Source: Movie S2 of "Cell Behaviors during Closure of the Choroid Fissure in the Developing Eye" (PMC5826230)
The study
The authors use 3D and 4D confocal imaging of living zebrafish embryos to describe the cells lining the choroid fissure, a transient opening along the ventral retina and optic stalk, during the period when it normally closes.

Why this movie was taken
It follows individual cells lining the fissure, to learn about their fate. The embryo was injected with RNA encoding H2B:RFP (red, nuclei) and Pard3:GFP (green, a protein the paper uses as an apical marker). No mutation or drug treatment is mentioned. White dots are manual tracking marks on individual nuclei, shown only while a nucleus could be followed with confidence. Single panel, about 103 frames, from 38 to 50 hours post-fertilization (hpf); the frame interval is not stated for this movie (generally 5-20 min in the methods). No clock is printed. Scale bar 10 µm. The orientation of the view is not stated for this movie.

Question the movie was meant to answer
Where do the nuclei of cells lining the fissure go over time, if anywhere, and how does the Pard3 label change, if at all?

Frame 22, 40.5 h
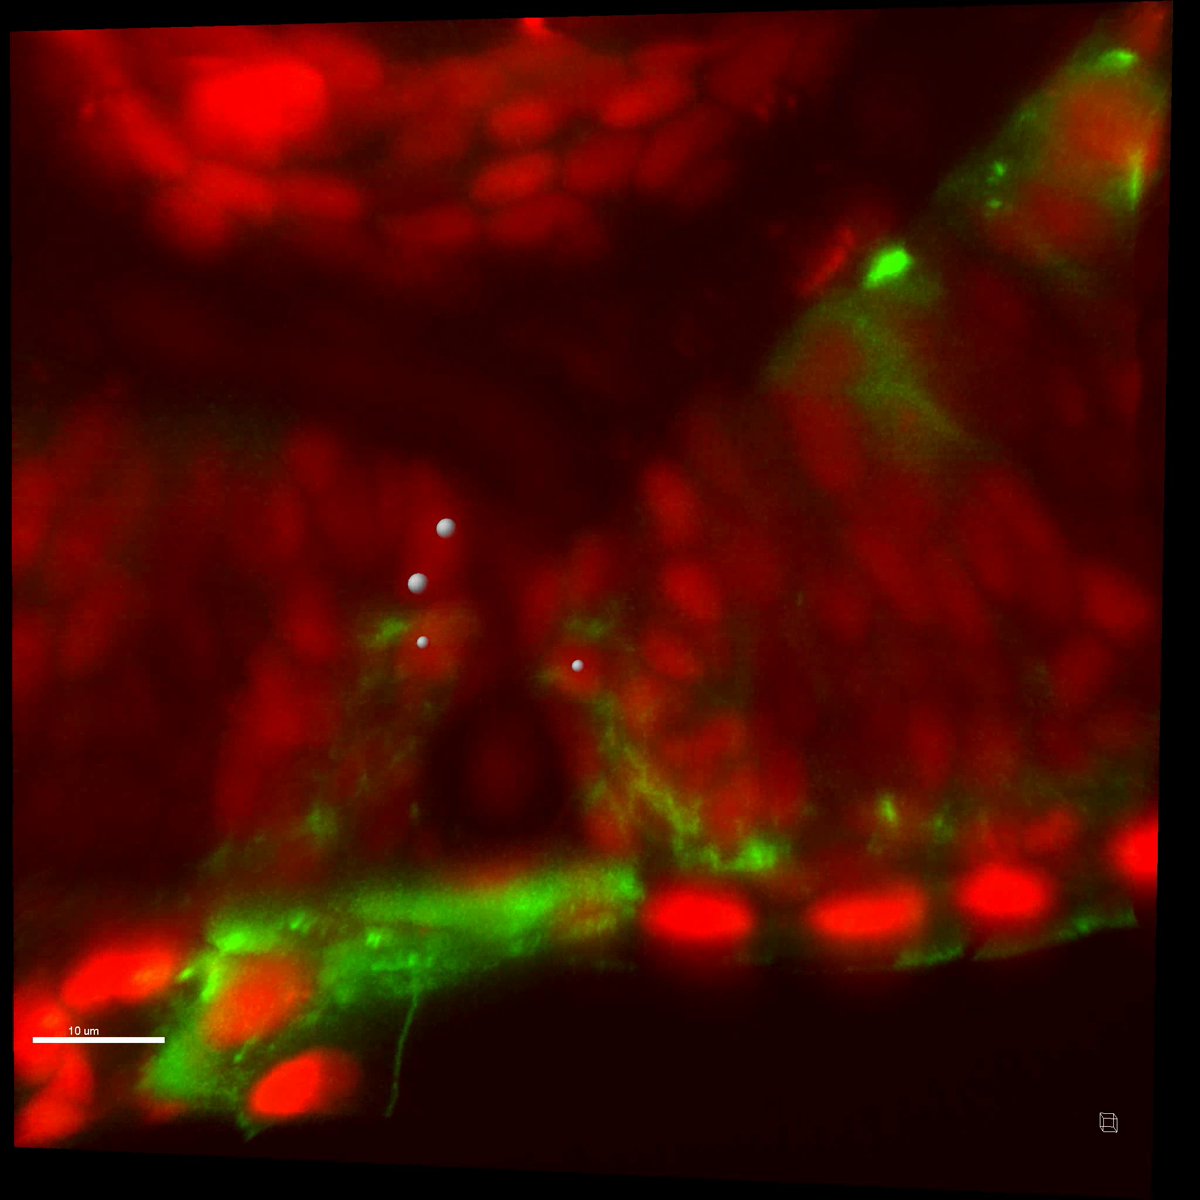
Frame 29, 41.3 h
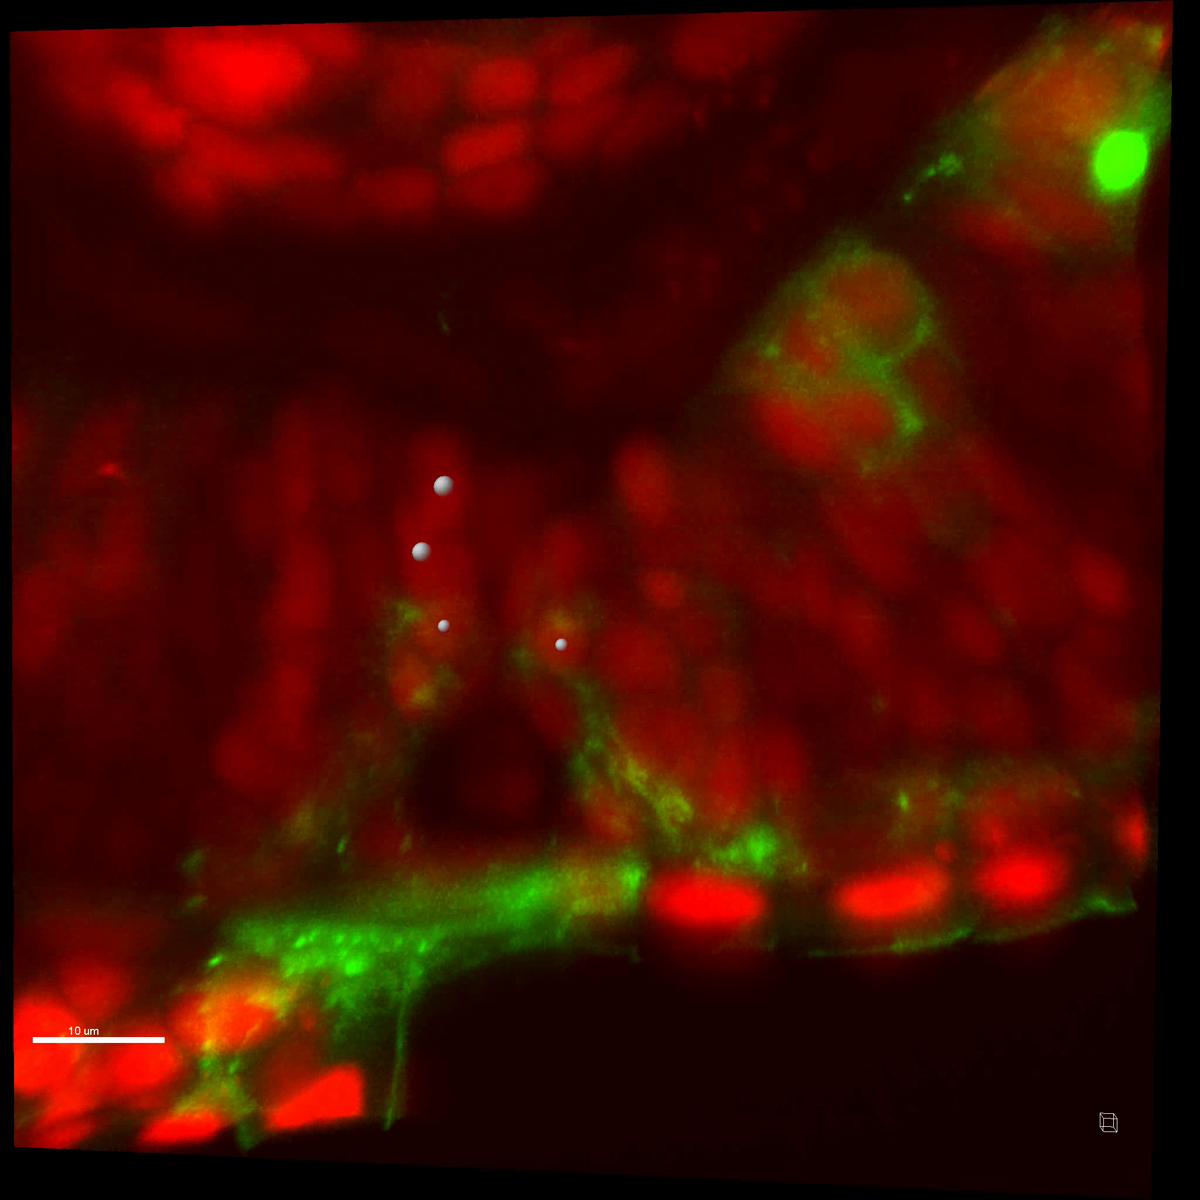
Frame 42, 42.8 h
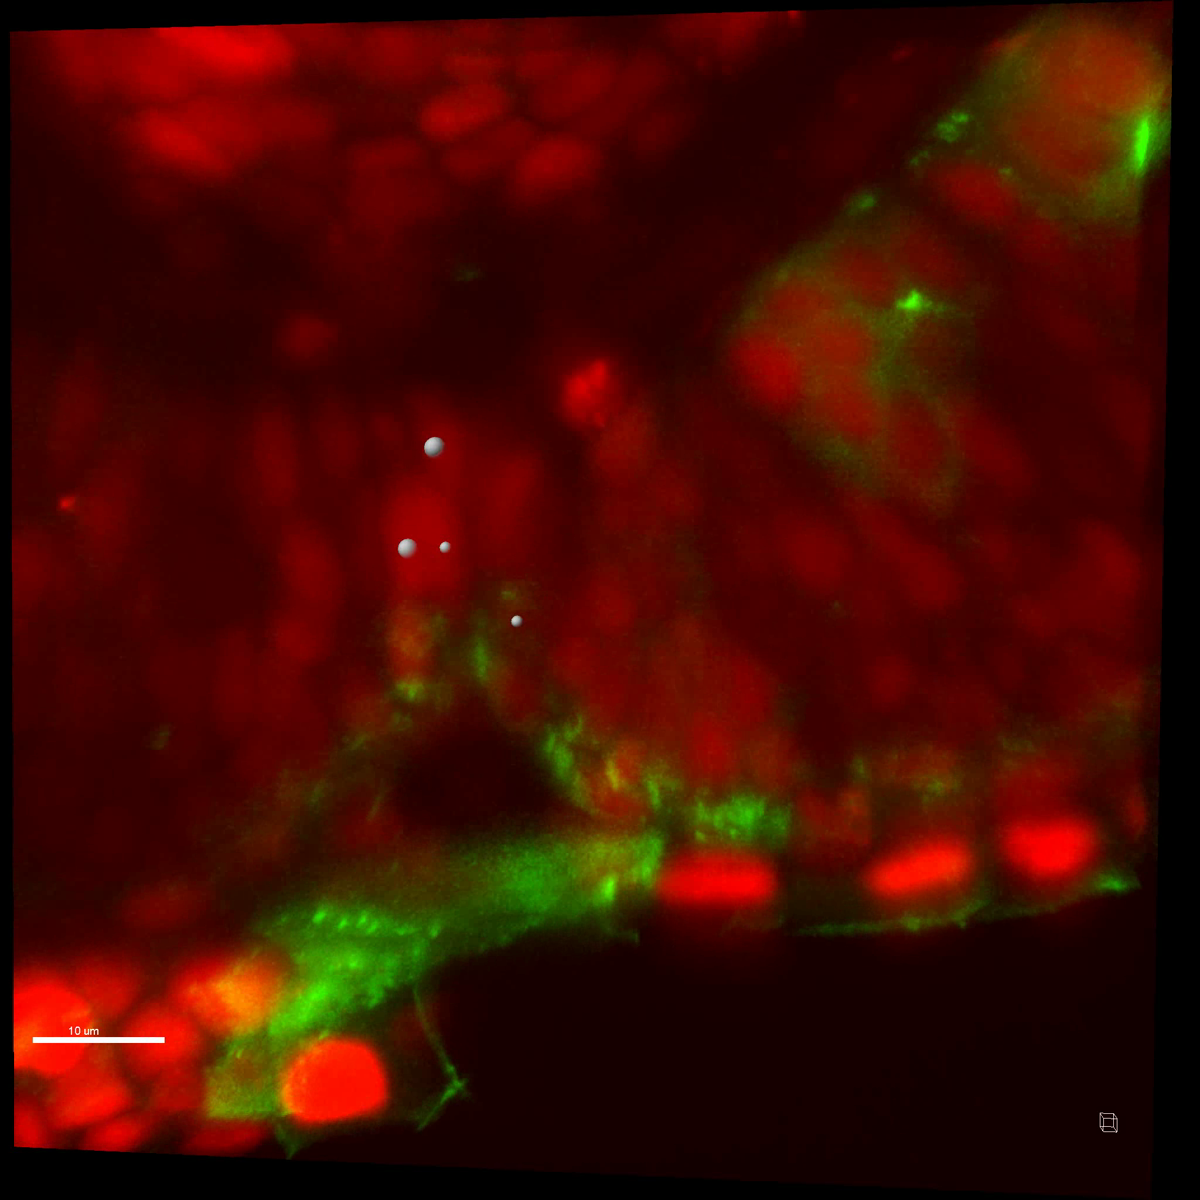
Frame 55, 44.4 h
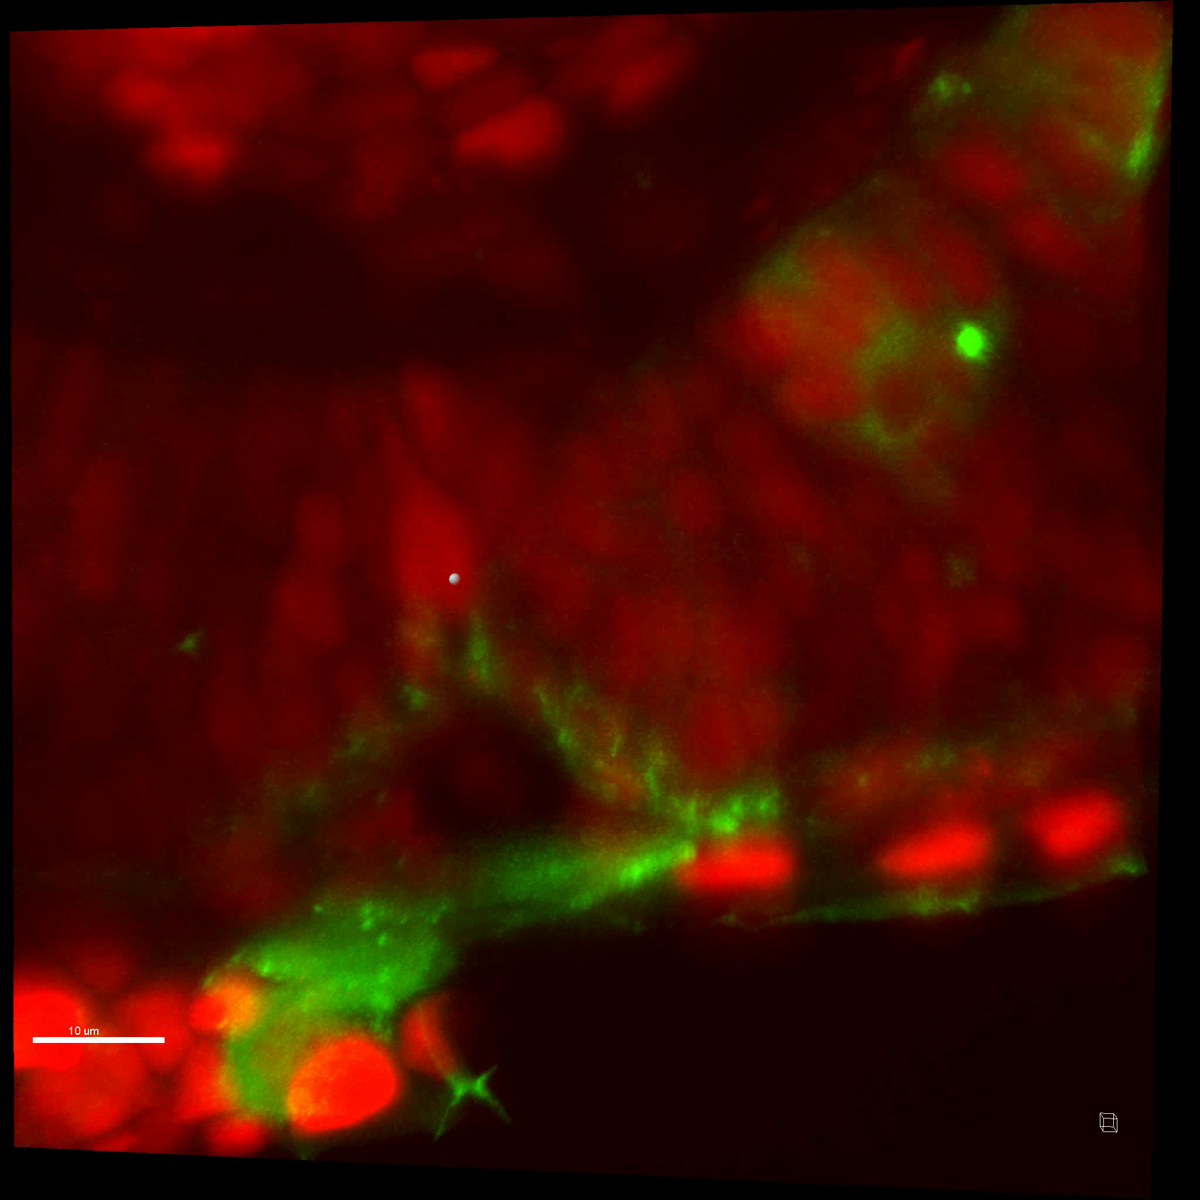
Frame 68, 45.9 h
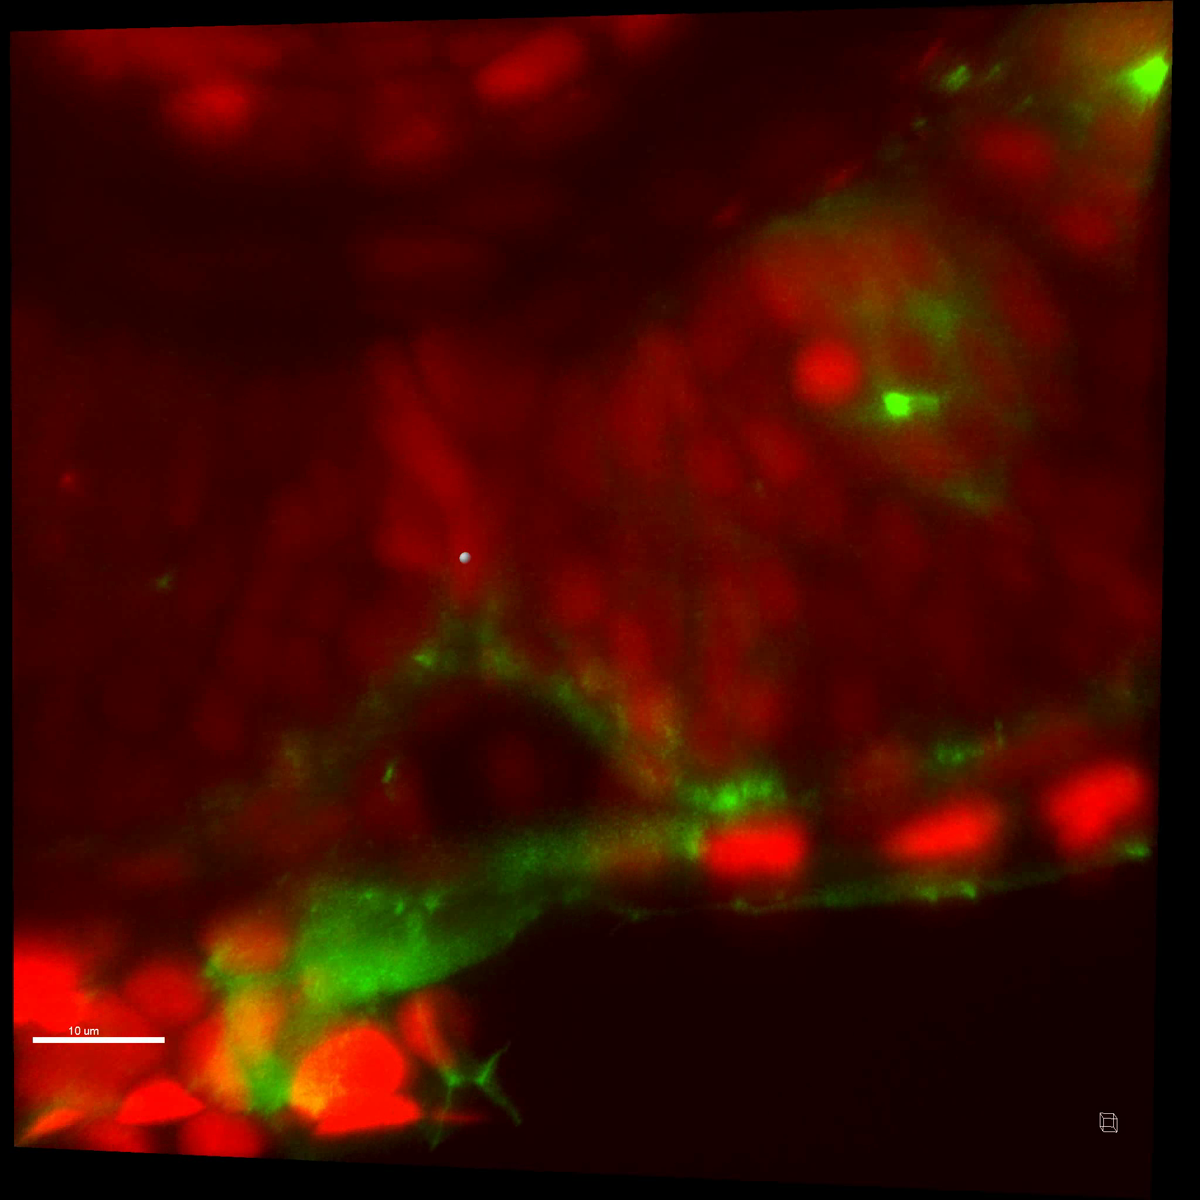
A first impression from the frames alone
Pard3 focus appears to relocate from the lens-facing edge to the centre of the labelled cluster, producing an ectopic rosette. Frames: from 38.0 to about 40.7 h the strongest Pard3 in this cluster is a cap at the lens-facing edge. At 41.1-41.4 h labelled borders divide the cluster and a focus appears inside it. From 42.4 h a focus is usually internal, and by 47.9-50.0 h it is a bright hub with borders radiating between surrounding nuclei. Knowledge: the lens-facing side is basal, so Pard3 is expected on the other side. Inference: cells with high Pard3 may first mislocalize it and then build a shared internal apical point, like a small neural rosette. The notes suggest a standing rosette but do not discuss the apparent change from edge to centre. Overexpression, aggregation or new cells entering the plane are alternatives.

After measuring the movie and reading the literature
Mispositioned polarity spots change inside a cell clump
In one clump of retinal cells carrying much injected Pard3:GFP, a bright spot on the wrong (lens-facing) side coexists with, and is then replaced by, separate bright spots inside the clump, while cells there divide away from the normal site.

What cannot be tested comes first: without a z-stack, a junction marker or a dose series, this movie cannot show that the same cells moved their apical site, or that the late structure is a true rosette. The one internal repeat also goes against a general rule: of two strongly labelled clumps in the field, one shows the change. The other, partly outside the frame, keeps rim puncta and a blob at the image edge, with no central hub in view.

The retina is a polarized sheet whose basal face looks at the lens. Pard3 should mark the opposite face, as it does along the fissure. In the clump described, the brightest Pard3:GFP is instead at the lens-facing rim in 25 of 25 frames up to 40.8 h, and inside the clump in 21 of 21 frames from 47.6 h. Median distance from the margin is 1.8 µm and 6.3 µm. That part of the observation is firm.

The relocation is not. The rim cap drops abruptly at 40.9 h, but a rim spot brightens again around 42.0-42.6 h before it goes. I first missed this because the measuring box cut it off. Rim and interior foci coexist in 14 of 19 frames between 40.9 and 43.1 h. Three interior foci follow one another, with six frames at 44.9-45.5 h in which none is strong. The late hub sits where several labelled borders meet. Replacement fits better than travel.

Two divisions were seen in the clump, both away from the normal apical surface. They fit disorder in the sheet. They do not show that division seeds the foci, since the first interior focus precedes the first clear mitosis.

Whole-field drift or refocus is excluded by steady skin and lens, but the clump and adjacent retina change faster than usual around the transition, so other cells or depths may have come into view. Saturated blobs that come and go also leave aggregates open.

The best reading, inferred at about even odds, is a local polarity disturbance in cells with much injected Pard3:GFP. The paper uses the movie for nuclear tracks and Pard3 retraction only, and its Pard3 panel shows the fissure. Clumps with ectopic divisions and central Pard3 are known from Mpp5a- or Rab11a-deficient neural tube, central Pard3 with ZO-1 from transplanted clusters, and a caution about injected Pard3-GFP is in print. What remains new is only the order of events in one retinal clump. ZO-1 staining across a dose series would decide it.

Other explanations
1) Different cells or depths entering view. For: correlations fall locally around frames 22-28, new nuclei appear, the rim spot dims and re-brightens, foci vanish in frames 60-65. Against: rim and interior foci share the same view in 14/19 frames 26-44; skin and lens steady. As main cause about 0.25. 
2) GFP aggregates. For: saturated blobs that appear and vanish abruptly, and a large blob in the second clump. Against: the late hub sits at a multi-cell vertex for hours. About 0.15. 
3) Ectopic mirror-symmetric divisions seed the foci (known). For: divisions precede B and C. Against: A precedes the first clear mitosis, C appears about 2 h after the second, no lineage traced. About 0.1 as an added mechanism (it may overlap with the main reading). 
4) Ordinary non-apical progenitors or translocating neurons (abstract only). Does not explain a shared hub. About 0.05.

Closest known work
Nearest: PMC7774892 (passages opened): mpp5a morphants/mutants and DN-Rab11a neural rod; rosette-like clumps, ectopic divisions, central Pard3. Differs: hindbrain, defined perturbation. Left as new: only the order rim focus, coexistence, interior hub in one retinal clump. 
PMC3623869 (passages opened): transplanted neural clusters with central Pard3-GFP and ZO-1; heterochronic grafts form rosettes in host neuroepithelium. 
PMC2791883 (passages opened): mirror-symmetric divisions place Pard3-GFP at the furrow; ectopic ones make ectopic apical surfaces. 
PMC5994761 (passages opened): N-cadherin mutant rosettes; caution on precocious Pard3-GFP from mRNA. 
PMC3773332 (passages opened): early apical Pard3 in retina, mosaic RNA; no internal hub in the passages read. 
PMC5356445 (abstract only): non-apical progenitors.

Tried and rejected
Migration of one focus: not supported, since rim and interior foci coexist in 14/19 frames 26-44. Simple fading of the cap: my own first reading, corrected when the search box was enlarged. Whole-field drift, splice or refocus: rejected. Diagonal-ray depth was replaced by nearest-margin distance; its frames 34-59 range of 1.8-15.2 µm includes contour failures at frames 51-53 and is not relied on. Edge-band fraction: mask leaked, discarded. Division as sole trigger: not supported.

